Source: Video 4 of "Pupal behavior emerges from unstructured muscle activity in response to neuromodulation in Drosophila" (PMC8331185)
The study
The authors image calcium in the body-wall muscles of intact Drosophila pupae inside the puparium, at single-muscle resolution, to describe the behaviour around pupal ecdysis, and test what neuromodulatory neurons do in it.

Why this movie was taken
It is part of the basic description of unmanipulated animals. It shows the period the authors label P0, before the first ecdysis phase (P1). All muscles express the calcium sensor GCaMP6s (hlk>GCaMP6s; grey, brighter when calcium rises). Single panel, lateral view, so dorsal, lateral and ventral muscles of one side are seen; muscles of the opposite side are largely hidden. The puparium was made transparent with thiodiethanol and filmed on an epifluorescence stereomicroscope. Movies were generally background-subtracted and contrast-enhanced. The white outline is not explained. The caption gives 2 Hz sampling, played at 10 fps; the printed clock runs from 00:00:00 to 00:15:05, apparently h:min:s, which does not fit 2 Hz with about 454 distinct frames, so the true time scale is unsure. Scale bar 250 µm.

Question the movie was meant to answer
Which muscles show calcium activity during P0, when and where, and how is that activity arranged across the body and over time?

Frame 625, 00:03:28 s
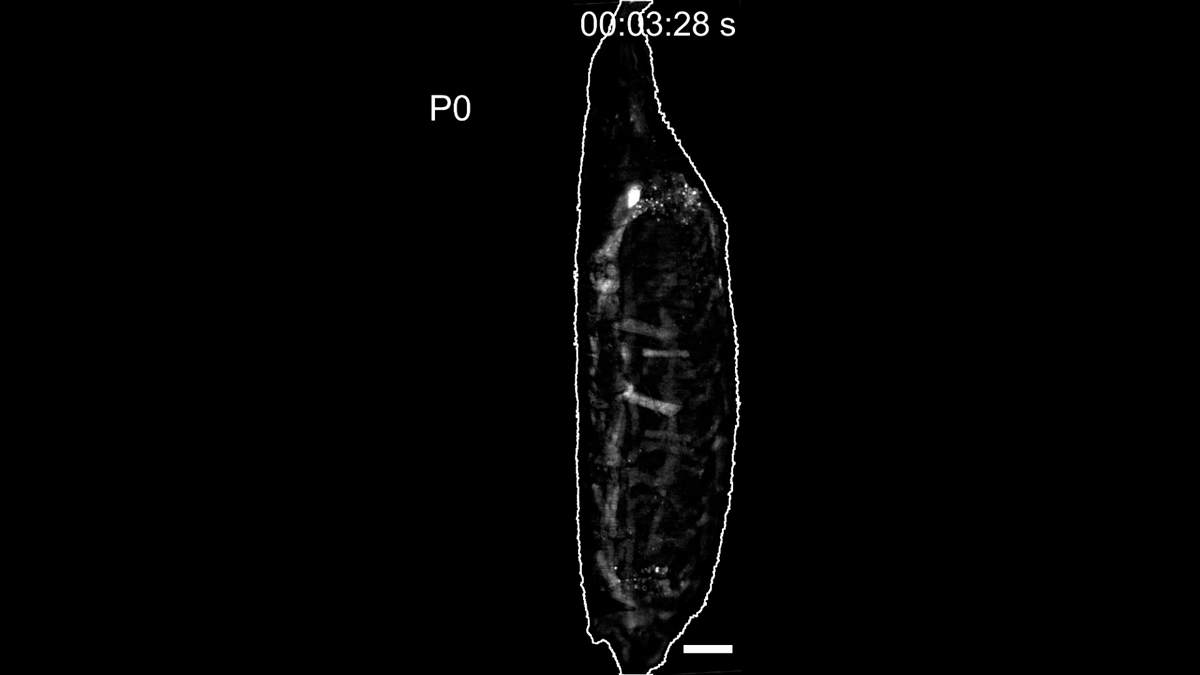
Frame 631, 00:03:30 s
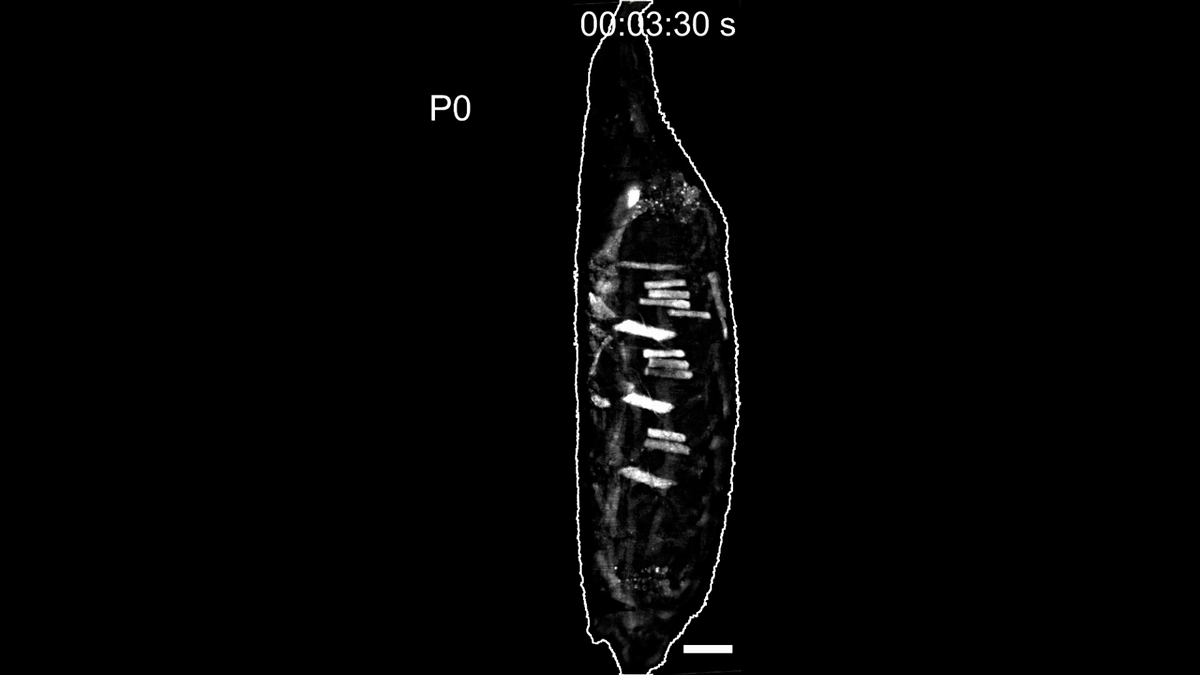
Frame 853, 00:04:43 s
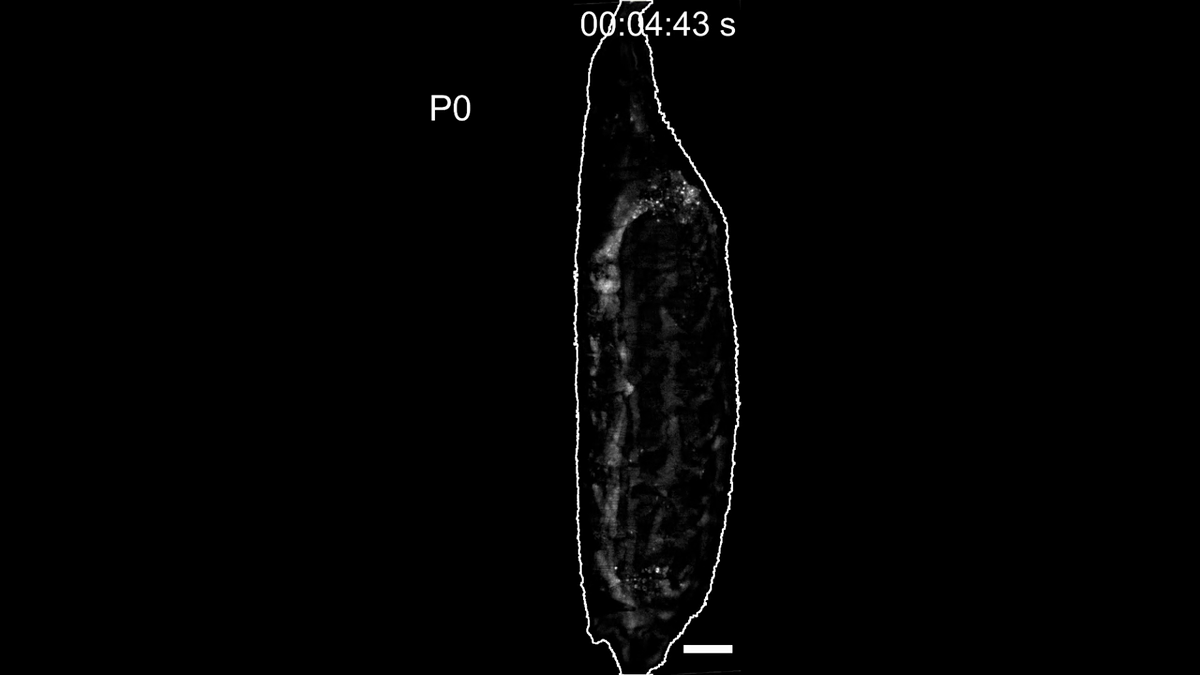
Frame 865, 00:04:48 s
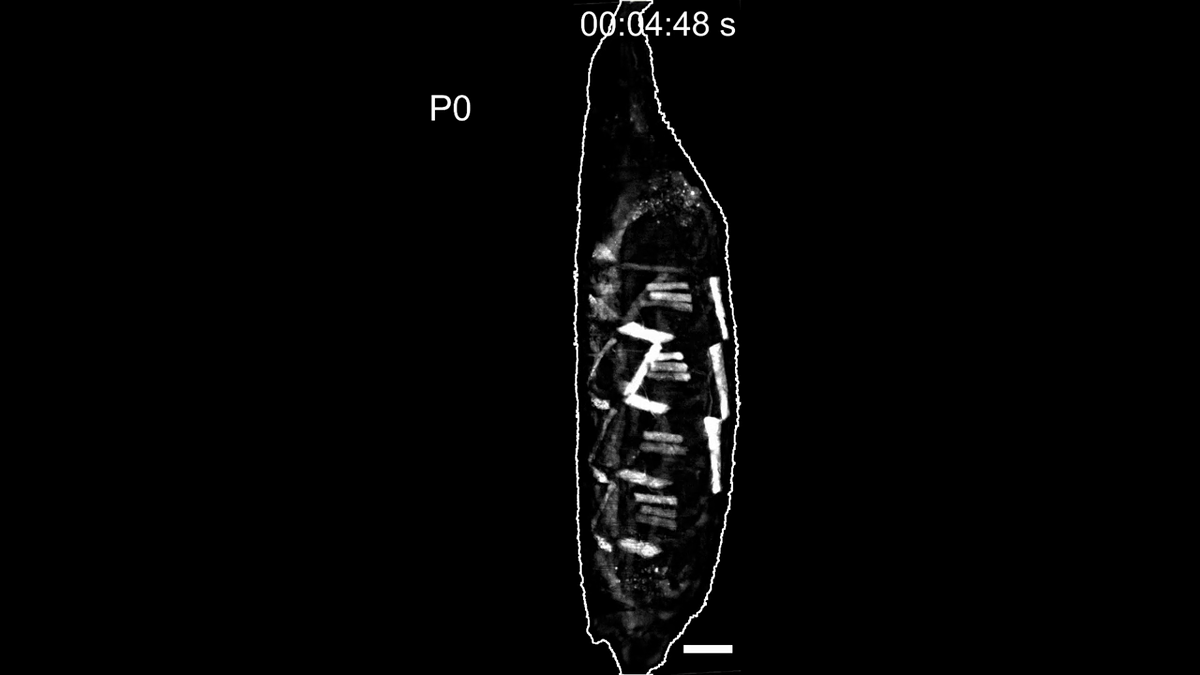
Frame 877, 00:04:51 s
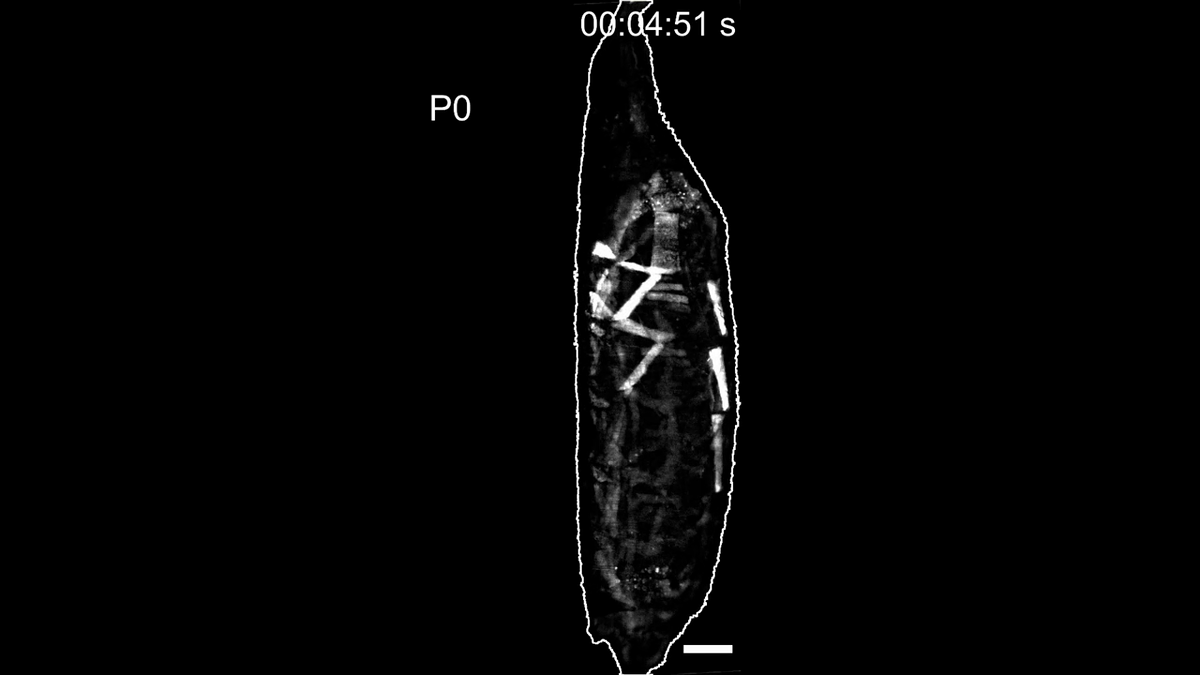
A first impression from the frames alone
Each slow tail-initiated wave follows another burst by nearly the same delay. Seen and timed in the notes: the three waves that begin in the posterior trio and squat or slanted posterior fibres (about 2:40, 9:28, 13:57) follow bursts at 2:08, 8:53 and 13:25, so the lags are 32, 35 and 32 s on the printed clock. All bursts in this movie are 27-87 s apart. The leading bursts differ in onset (mildly forward, backward, near-synchronous), so they do not themselves spread into the tail wave. Inference: an anterior or mid-body burst may bias the posterior circuit to fire after a set delay, for example by rebound or slow modulation, giving a two-part motif inside activity that looks irregular. The ratio of intervals survives an unsure clock, but there are only three cases, the grouping was chosen after seeing the data, and several other intervals are also short (37, 38, 41, 27 s).

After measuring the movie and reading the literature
Tail waves at matching delays: no fixed rule
In one fly pupa just before ecdysis, the three muscle waves that start furthest back each follow another burst by about 30-35 seconds, but another clearly tail-led wave waited about 50 seconds, so a fixed delay is not shown; at most, tail starts may be commoner after short pauses, which three or four cases cannot establish.

Two tests that the claim needs could not be run: repeating it in other P0 animals with 'tail-led' defined beforehand, and silencing the front of the body. No other movie opened shows P0 (0 of 4), so everything below rests on one pupa and 17 intervals.

The three waves are real. Tracing nine lateral muscle regions shows the posterior trio and squat fibre first, then activity moving forward at 1.4-2.8 s per segment (seen). They follow the previous burst by 30.9, 35.4 and 29.7 s.

The rule of one delay fails as worded. A fourth tail-first wave, at 445 s, starts in the same posterior trio and runs forward after 50.5 s, so 3 of 4 obey. Defining tail-led by first-active region gives 7 bursts with lags of 27-87 s, and ranking by slowness of the wave gives no effect. Nine of 17 intervals are 45 s or less, and three drawn from those are equally tight 12% of the time. Most bursts (13 of 17) were followed by little or no posterior activity at that delay. Several possible groupings would bring P to 0.09-0.30.

Other measurements lean the other way. Ranked by how far back the first activity lies, the three claimed waves come top, and the four most posterior starts follow exactly the four shortest pauses, 27-35 s. Correcting for the choice of cut, P is 0.004-0.045 over four burst lists and three time windows. Pauses under 36 s led to a posterior start in 4 of 4, longer ones in 2 of 13, although the last of the four is cut off by the film's end and a lower threshold gives 5 of 7 against 2 of 12. Posterior activity also rises 26-40 s after bursts (P=0.01). The plain rank correlation is mostly not significant. All these tests reuse the film that suggested the idea.

If anything is there, it looks less like a trigger with a set delay than a bias: after a short pause the tail leads, perhaps because it was less used in the burst before. That cause is untested, and the third wave, preceded by a burst that did use the tail, fits it poorly. The opposite side of the body is hidden.

The paper calls P0 stochastic, gives 34 s bouts with 8 s rests and plots how many run posterior to anterior, but no link between pause and start site in what I read. The nearest opened work finds event-to-event timing effects in isolated larval nervous systems (PMC12088524). My judgement: chance and selection 0.62; some history dependence about a third, a fixed delay only 0.10.

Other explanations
(1) Short-pause bias: when a burst comes soon after another, the tail leads because it is more recovered than front and middle. Likelihood 0.22. For: 4 of 4 intervals <36 s vs 2 of 13 longer ones start posteriorly; the bursts before the first two waves barely used the tail (postMax 2, 5); posterior recruitment tends to alternate, rho -0.44, P=0.075. Against: the burst before the third wave did use LT5 (postMax 62); bursts at 88.7, 207.6 and 328.5 s spared the tail with no tail wave next; the low threshold adds 2 short intervals with non-tail starts.

(2) A set delay triggered by an anterior or mid-body burst (the first reader's idea). Likelihood 0.10. For: spread of 5.7 s in three cases, P(range)=0.018. Against: the 50.5 s case; 13 of 17 bursts followed by little or no posterior signal (<=21) at that delay.

(3) Hidden opposite side: left-right alternation (Fig. 2B) could put unseen bouts inside long intervals. Likelihood 0.04. Untestable in this view. The P1 Lift-RollCon pairing does not match: posterior Lift first, forward wave about 13 s later (Video 3).

(4) Artefact (drift, splice, clock). Likelihood 0.02. Distinct muscles light and fade in place with no splice seen in the frames viewed; the clock gives intervals of the order of the paper's bouts.

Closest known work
Nearest: PMC12088524 (passages opened). Isolated larval CNS: transition probabilities between forward waves, backward waves, anterior and posterior bursts; a shortened A8 cycle after a posterior burst (31 sequences, 6 preparations). Same: one event affects timing of the next along the body. Differs: larva, second-scale cycle, preceding event is an abortive posterior burst. PMC8331185 (source, opened): same movie and P0 bout statistics, no lag-by-start-site analysis. PMC4637366 (passages opened): isolated larval CNS, forward waves start in A7-A8/9 and backward in thorax; no lag rule in passages read. PMC10409504 (passages opened): larval LT muscles co-contract between waves and their contraction scales with interwave time; crawling stage and second scale. Crisp 2008/2011 (embryo bursts) cited by the source, not found and not opened. Left as new, if it repeats: a link between pause length and start site in pupal P0.

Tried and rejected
Three thresholds: the three lags stay 29-35 s, but the set of other bursts changes. Counting weaker anterior events as bursts leaves the three lags unchanged; intervals then range 8.1-79.1 s, 4 of 26 within 28-37 s, so any minimum gap depends on threshold. Autocorrelation of lateral activity: weak peak 0.08 at 37-43 s. Rankings by wave slope and by first-active region: no effect. Ranking by early position: effect kept, reported above. A post-burst test with tail waves left out of the reference gave P=0/500 but is circular. P=0.002 printed in a check is for a spread of 3.5 s, tighter than observed, so not used. Start position vs previous burst's start: rho -0.39, P=0.12. Duplicate-frame check could not fix the frame period. My first version of this report leaned too far towards chance; checks made me lower that probability.

